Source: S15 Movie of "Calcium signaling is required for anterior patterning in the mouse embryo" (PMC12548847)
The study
The authors film live mouse embryos from E0.5 to E5.5 carrying the calcium sensor GCaMP6f, map where and when cytosolic calcium changes, and test with inhibitors of the SERCA calcium pump whether this activity matters for migration of the distal visceral endoderm.

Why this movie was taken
To follow calcium within individual epiblast cells at higher time resolution than the study's other films. It shows an untreated, freshly dissected E5.5 GCaMP6f:mTmG embryo on a lattice light-sheet microscope. At this stage the epiblast adjoins the extraembryonic ectoderm, and visceral endoderm surrounds both. Left panel: membrane-tdTomato (grey, cell outlines) merged with GCaMP6f (purple through orange to yellow-white, brighter when calcium is higher). Right panel: GCaMP6f alone. Each frame is a maximum intensity projection of a near-full volume, taken every 2 s; this is a 20 s excerpt (clock 0 to 20 s) of a 20 min recording. Scale bar 10 µm.

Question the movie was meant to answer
How is the calcium signal distributed within epiblast cells, and does its position change over time?

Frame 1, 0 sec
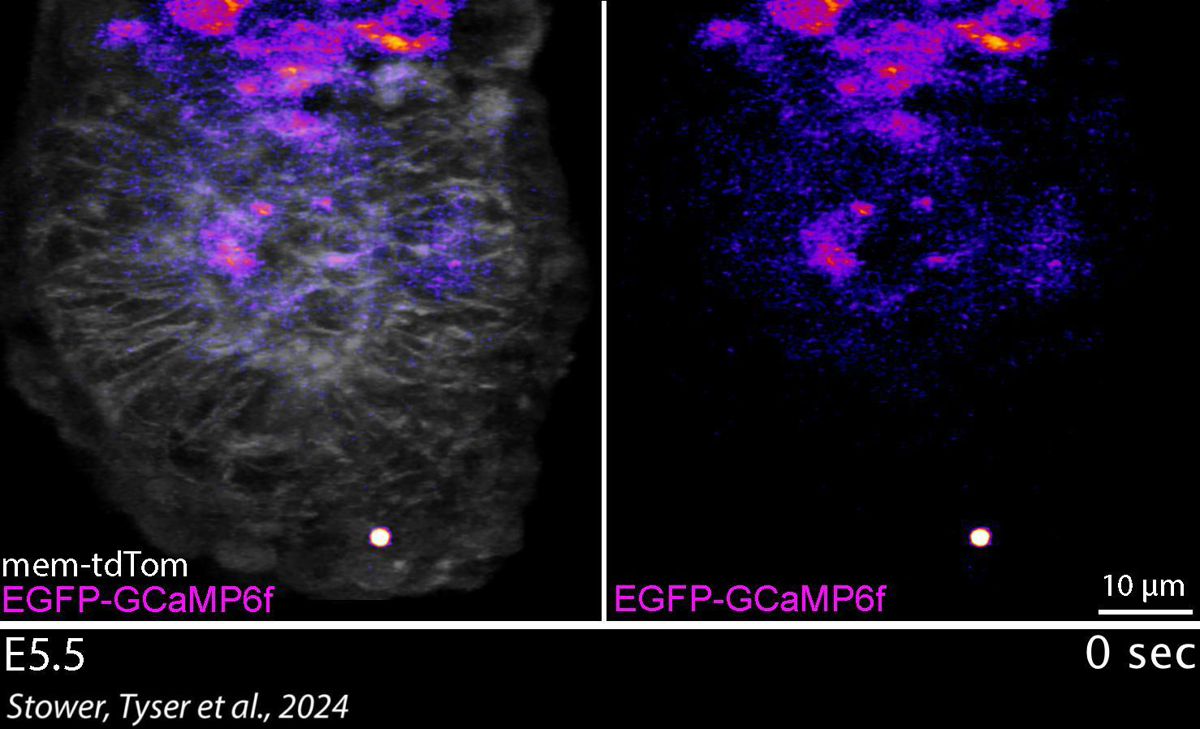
The epiblast of this E5.5 embryo is a cup of pluripotent cells that will form the fetus. Its elongated cells lie side by side like spokes, as the radiating tdTomato membranes show, with apical ends converging on the centre and basal ends facing the thin visceral endoderm outside. The extraembryonic ectoderm probably begins at the upper edge of the field.

Resting cells keep cytosolic calcium near 100 nM by pumping it out across the plasma membrane and into the endoplasmic reticulum through SERCA. When channels in the ER or plasma membrane open, calcium rises, binds GCaMP6f and brightens it. Buffers and pumps can confine that rise to one part of a cell, and sampling every 2 s should show whether it stays put, spreads or recurs elsewhere.

At this moment most of the epiblast is near baseline, with dim, speckled GCaMP6f. A patch several micrometres across and a few foci of 1–2 µm stand out around the centre, smaller than these long cells, so calcium is probably raised locally, perhaps toward apical ends, although projection overlays cells at different depths. Signal is stronger and broader proximally, probably in extraembryonic ectoderm. The saturated, sharply round distal spot cannot be read as a calcium event from one frame.

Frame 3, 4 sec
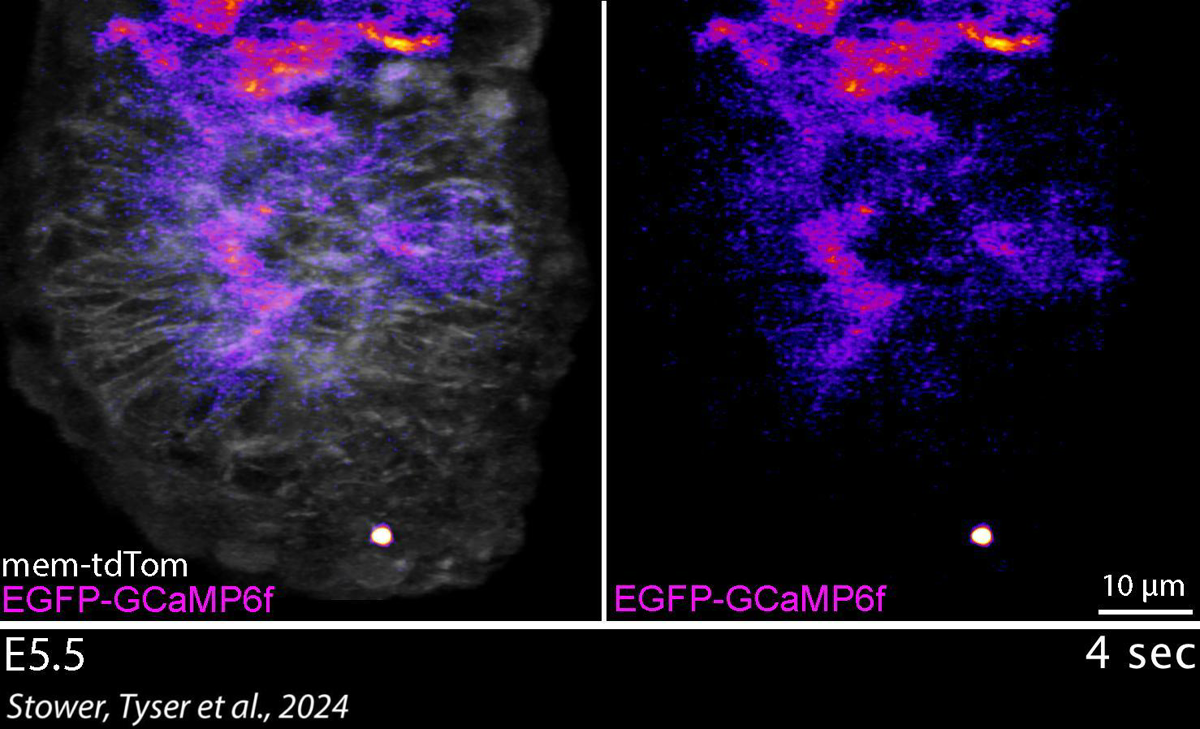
Calcium has risen in more of the epiblast within 4 s, while some of the earlier sites have returned towards baseline. The patch beside the centre and the small focus next to it persist, but GCaMP6f now also brightens a streak just distal to them. This streak is strongest near the centre and fades outward for about 10–15 µm, roughly along the radiating membranes. One elongated cell, or a few neighbours, has probably raised calcium most strongly apically, with a weaker rise towards the base.

Across the centre, two small foci have faded, and a new patch lies within a broader, dim rise. Local clearance by SERCA and plasma-membrane pumps could end the brief foci, while IP3-receptor release could start new ones. Signal spreading from the persistent patch would need only about 2 µm/s, but separate cells firing independently fits equally well. Proximal tissue, probably extraembryonic ectoderm, also brightens. The distal spot stays saturated and round, making a calcium transient less likely.

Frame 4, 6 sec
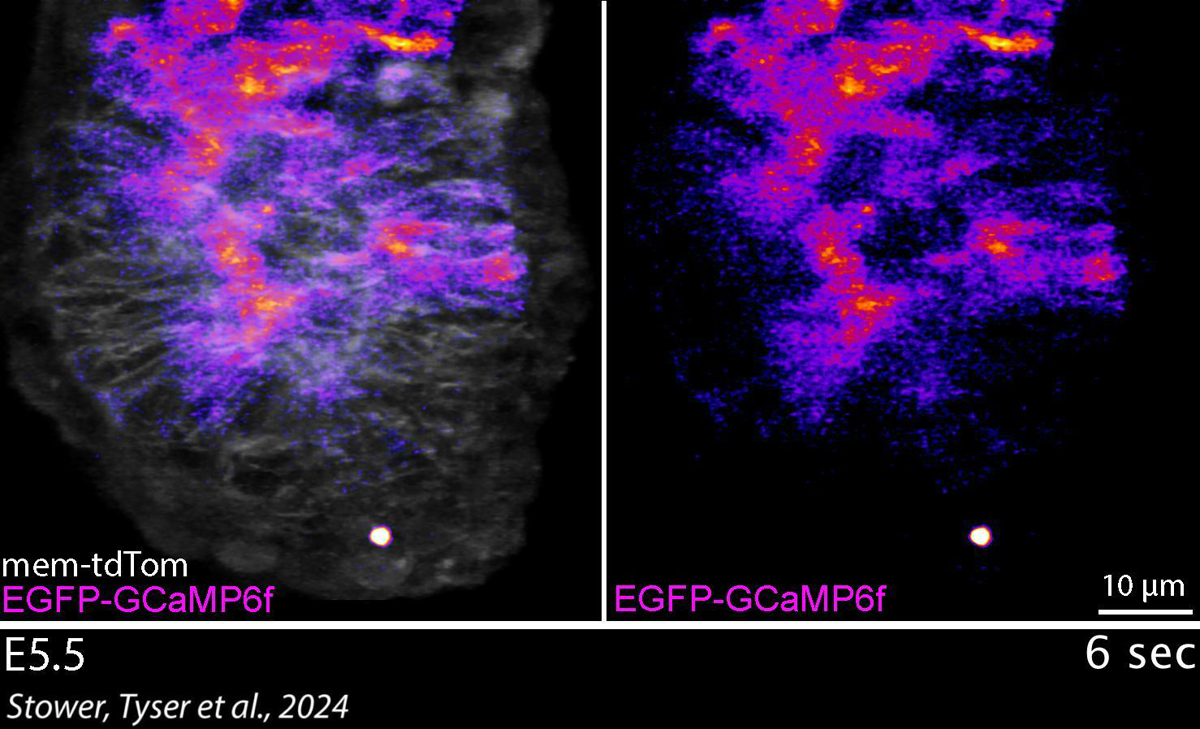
Calcium is now rising in many epiblast cells at once, mostly by strengthening where it was already slightly raised. Beside the centre, the patch and streak brighten in place. Across the centre, GCaMP6f lights up two sites about 10 µm apart along the radiating cells: one nearer their apical ends, one near the border with the visceral endoderm, with a weaker rise between. High calcium is therefore not restricted to apical ends, although projection cannot show whether both sites belong to one cell.

Both sites were faintly raised 2 s ago, which weakens the idea of signal spreading from the central patch. More probably, moderate calcium sensitises IP3 receptors and amplifies release at several sites. A shared trigger or gap-junction coupling could align the timing.

Raised calcium also now links the proximal tissue to the epiblast without showing direction. Distal epiblast and outer visceral endoderm stay mostly dim, arguing against uniform brightening.

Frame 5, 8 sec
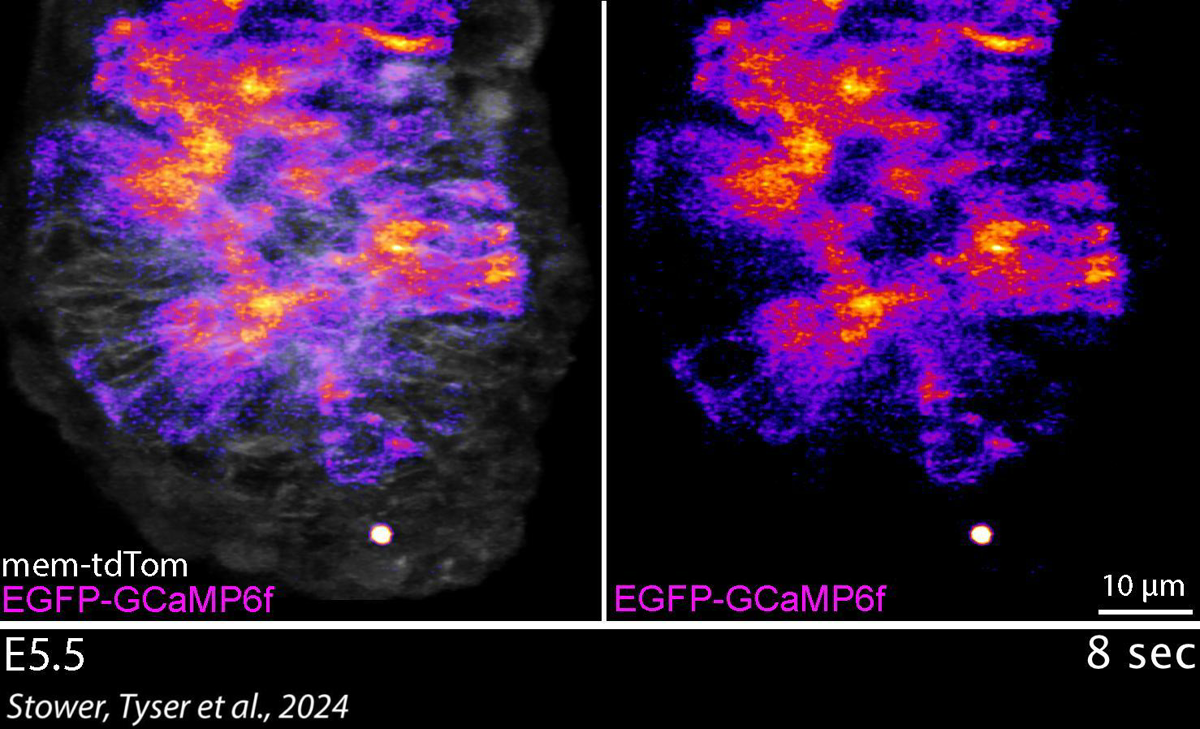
The calcium rise is still building and now recruits more distal epiblast. Most existing sites intensify where they were, including the streak beside the centre and both sites across from it. One proximal site also broadens towards the basal side, with weak GCaMP6f signal reaching close to the outer epiblast edge. The first persistent patch instead stops rising, and the small focus next to it hardly changes while its surroundings brighten. The patch therefore keeps its own time course, and the focus may not be following calcium at all.

Two ring-shaped rises emerge in the distal and lateral epiblast, with dark interiors about 3 µm and 5–6 µm across. Each is probably one cell's cytoplasm around a nucleus containing little sensor, which fits their place towards the basal side, where polarised epiblast cells keep their nuclei (PMC3991392). Active neighbours outlining a quiet cell could look similar, especially for the smaller ring. These cells therefore seem to raise calcium around much of the cell body, not only at one end.

Faint signal already marked these places 2 s ago, so a wavefront is not demonstrated. Regenerative IP3-receptor release in separately primed cells fits; rapid gap-junction coupling remains possible.

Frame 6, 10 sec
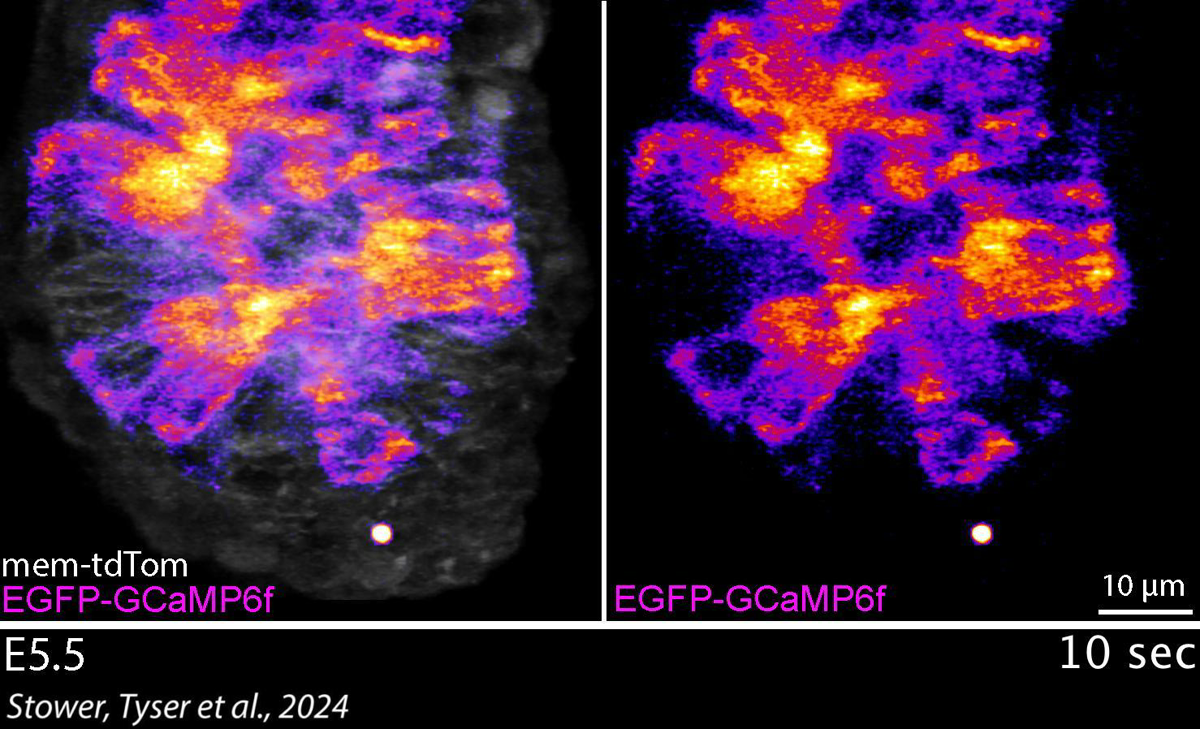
Calcium is now filling much of the length of individual epiblast cells, so the early patches look like the strongest parts of larger, cell-wide rises. The streak beside the centre has strengthened outward for roughly 15–20 µm and ends in a bright basal rim, while staying highest apically. Because that rim was already faintly raised, the base may simply be rising later, without a wave travelling to it. Regenerative ER release through IP3 receptors would probably fill a cell this long faster than buffered diffusion.

Across the centre, a dimmer oval, probably a nucleus, lies basal to the apical site. A tdTomato membrane runs lengthwise between the apical site and the brighter basal site, so these two probably belong to neighbouring cells rising together, unless projection has overlaid that membrane from another depth. Both earlier rings also brighten around their darker interiors, supporting the perinuclear reading, and the distal one is strongest on one side.

The proximal lateral site rises most, with signal reaching its basal edge. Dark, wedge-like sectors persist between active cells, so calcium is not spreading freely into every neighbour, though selective coupling or a shared trigger remains possible.

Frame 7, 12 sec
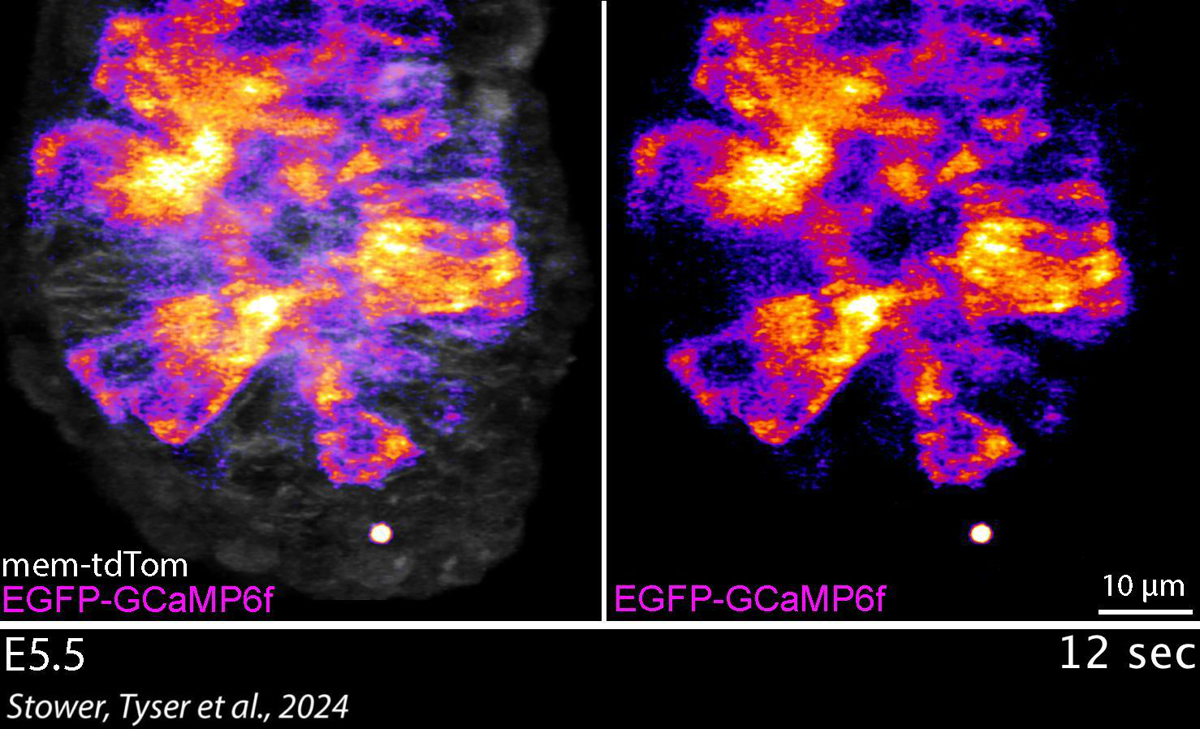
Active epiblast cells are still raising calcium along their whole length, and few new cells join. The streak beside the centre strengthens from its apical peak almost to its basal rim and now has a sharp, straight edge against a dark neighbour. A tdTomato membrane lies along that edge, so it is probably a cell boundary, and any gap-junction coupling there has passed too little calcium or IP3 to trigger the neighbour in the 8 s since the streak appeared.

Across the centre, GCaMP6f fills the space between two lengthwise membranes from apical to basal side, while the cell next to it keeps its dimmer oval. At least two adjacent cells are therefore probably active here, each raised along much of its length. The focus above the distal ring lengthens towards it, perhaps showing one cell's narrow apical process and its nucleus-containing basal body.

The brightest sites keep their positions, so these cells mainly amplify an existing pattern. Stronger apical signal could reflect greater release there, or converging cells overlapping in projection. Meanwhile, a bright proximal streak fades sharply, showing that calcium clearance and release proceed at different sites simultaneously.

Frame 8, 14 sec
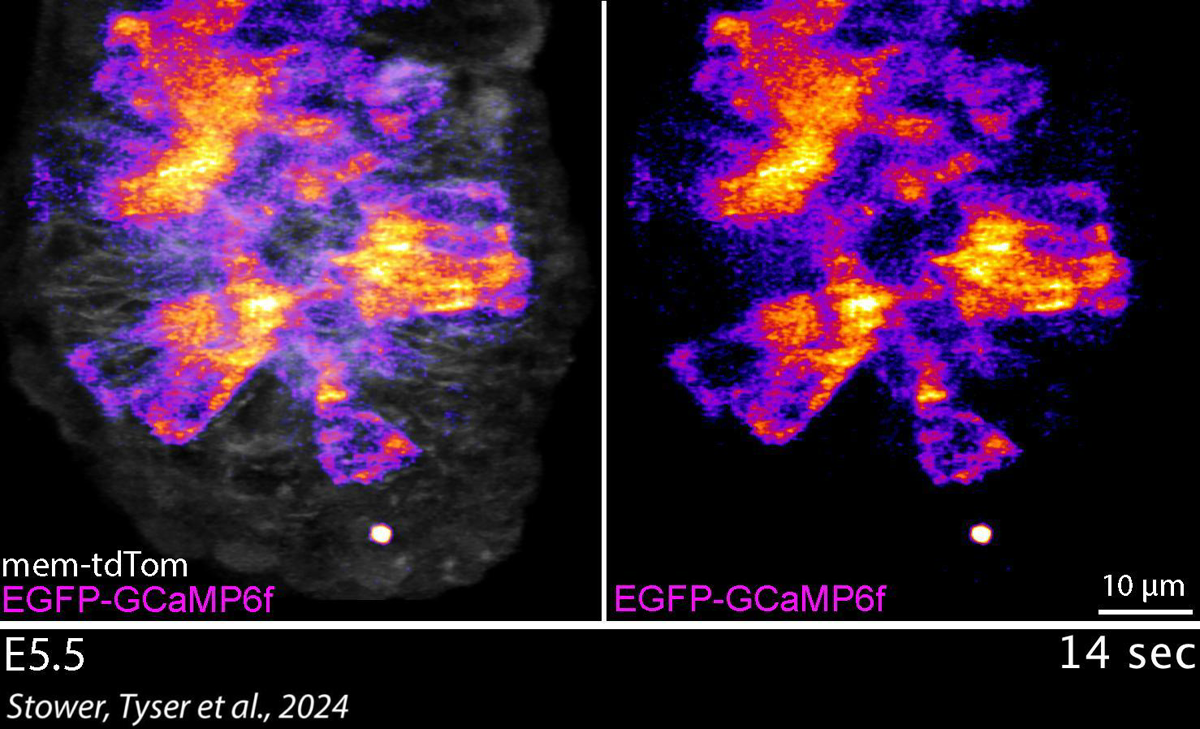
Calcium removal now outpaces release in many active epiblast cells, so the build-up is turning into decline, though each cell keeps its own timing. The proximal lateral site loses its brightest signal, and its basal extension falls almost to baseline within 2 s while a band nearer the centre stays high. Both nuclear-looking rings dim, and the cell beside the centre fades most in its basal body, keeping its apical peak and a strip along its sharp edge.

SERCA and plasma-membrane pumps probably drive this fall as IP3 receptors close; GCaMP6f releases calcium fast enough to follow it, with a half-time near 60 ms at 37 °C in vitro (PMC5138832). The basal end may clear sooner, or thin cytoplasm around a nucleus may simply drop out of view first.

Across the centre, calcium stays high in most of the active group. It still rises at the apical end beside the gap and holds in a strip along one side, but already falls at the basal edge, so clearance there is ahead of the apical end. No shared off-signal is evident. Peaks fade or persist where they formed rather than travelling, and the dark sectors remain quiet.

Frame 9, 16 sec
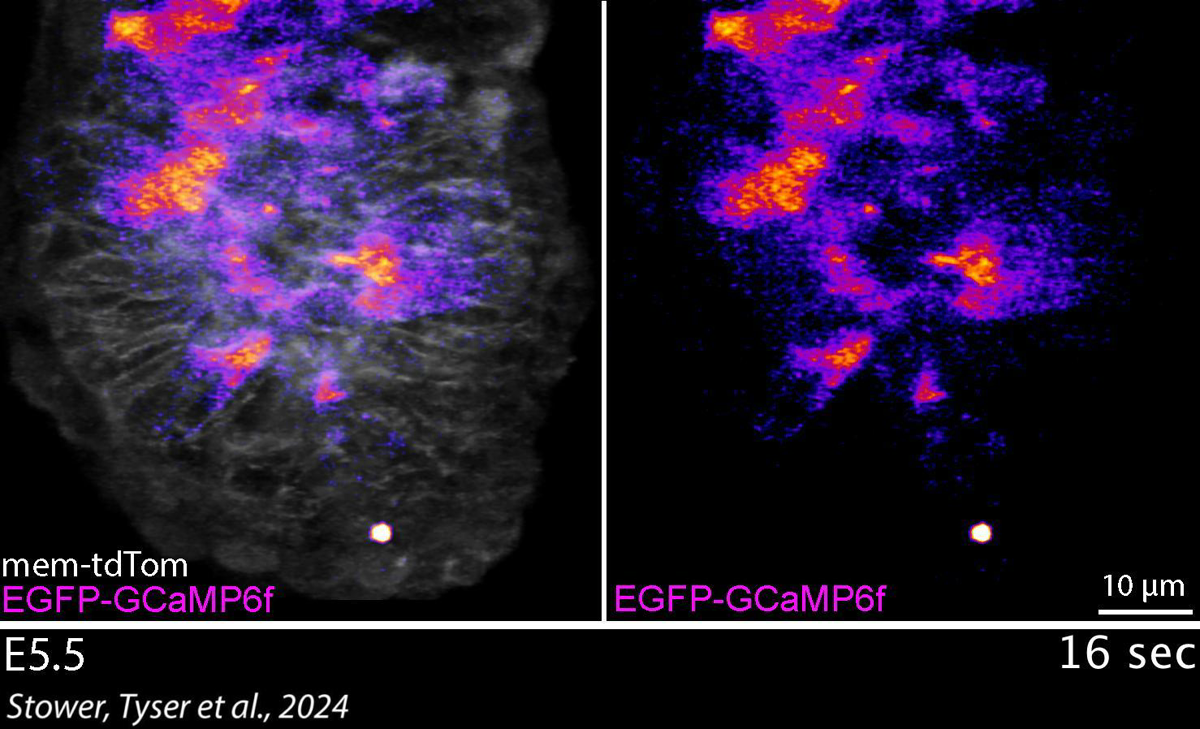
Calcium is now being cleared across almost the whole epiblast within one 2 s interval. The cells across the centre, high at 14 s, have joined the decline, so a shared loss of drive is more plausible than the last note allowed. Strengthening GCaMP6f signal at the proximal edge argues against general dimming.

Clearance is uneven between the apical and basal sides. The distal ring falls almost to baseline while the focus apical to it persists. Across the centre, a basal strip nearly as bright as the apical site drops further, and the basal edge disappears altogether, so a higher apical starting level alone does not explain what remains. Faster basal SERCA uptake or longer apical IP3-receptor release would fit, as would separate cells or overlapping apical ends in projection.

Beside the centre, however, the most apical peak also collapses, leaving a remnant about 5 µm more basal, where signal was already high. That peak may have belonged to another cell. Calcium therefore shrinks back to existing sites, with no sign of a travelling wave.

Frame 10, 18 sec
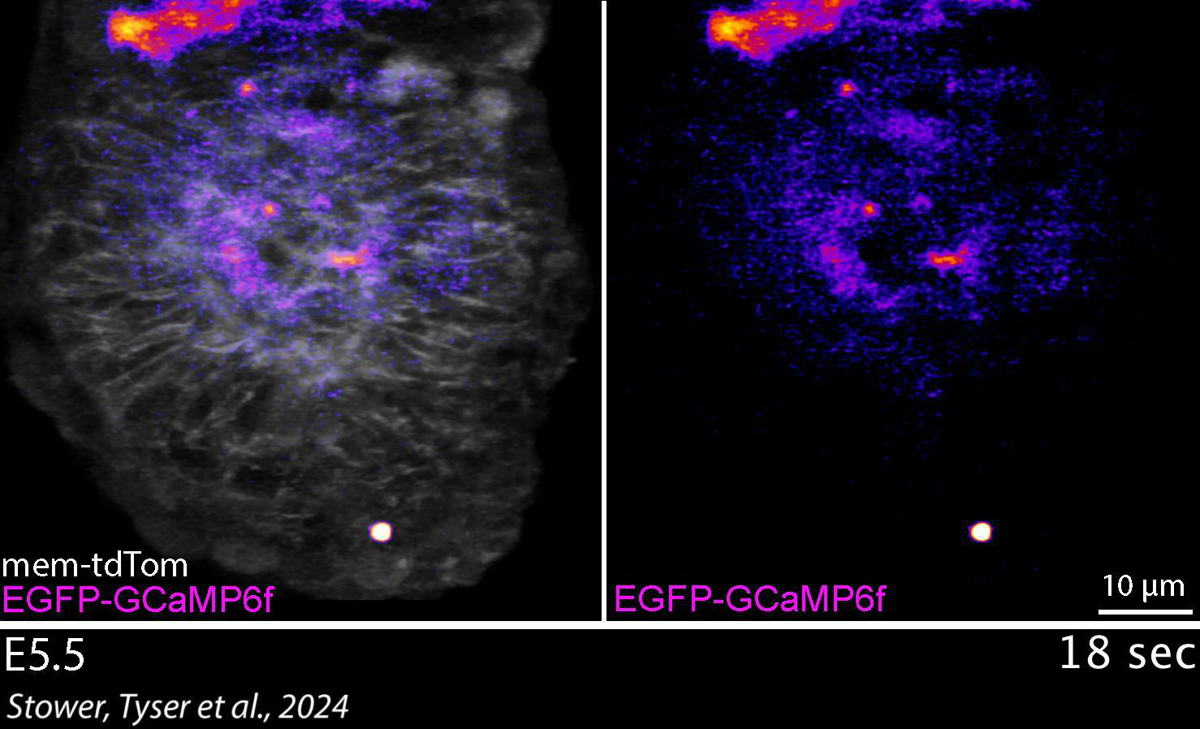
Calcium clearance is nearly complete across the epiblast, so the cell-wide rises have ended within about 6 s of their peak after a slower build-up. The proximal lateral site falls from one of the strongest GCaMP6f signals almost to baseline in 2 s. The remnant above the distal ring also vanishes, and the one across the centre shrinks to its apical tip, so their persistence at 16 s was mostly a short delay rather than lasting apical retention.

What survives is small and was already present: two foci of 1–2 µm and a streak about 4 µm long, with dim signal bordering a dark central gap that may be the early proamniotic cavity. The streak is the narrow apical end of the active group across the centre, pointing at the gap; its broader basal part has collapsed. Sustained local release there is possible, as is a separate cell.

One proximal group, probably extraembryonic ectoderm, is still high, having brightened steadily since the start. Other proximal sites have already cleared, so the fall is not confined to the epiblast and this group simply keeps its own slower course. The near-synchronous epiblast shutdown could still reflect a shared fall in drive, perhaps IP3, with SERCA and plasma-membrane pumps removing the calcium.

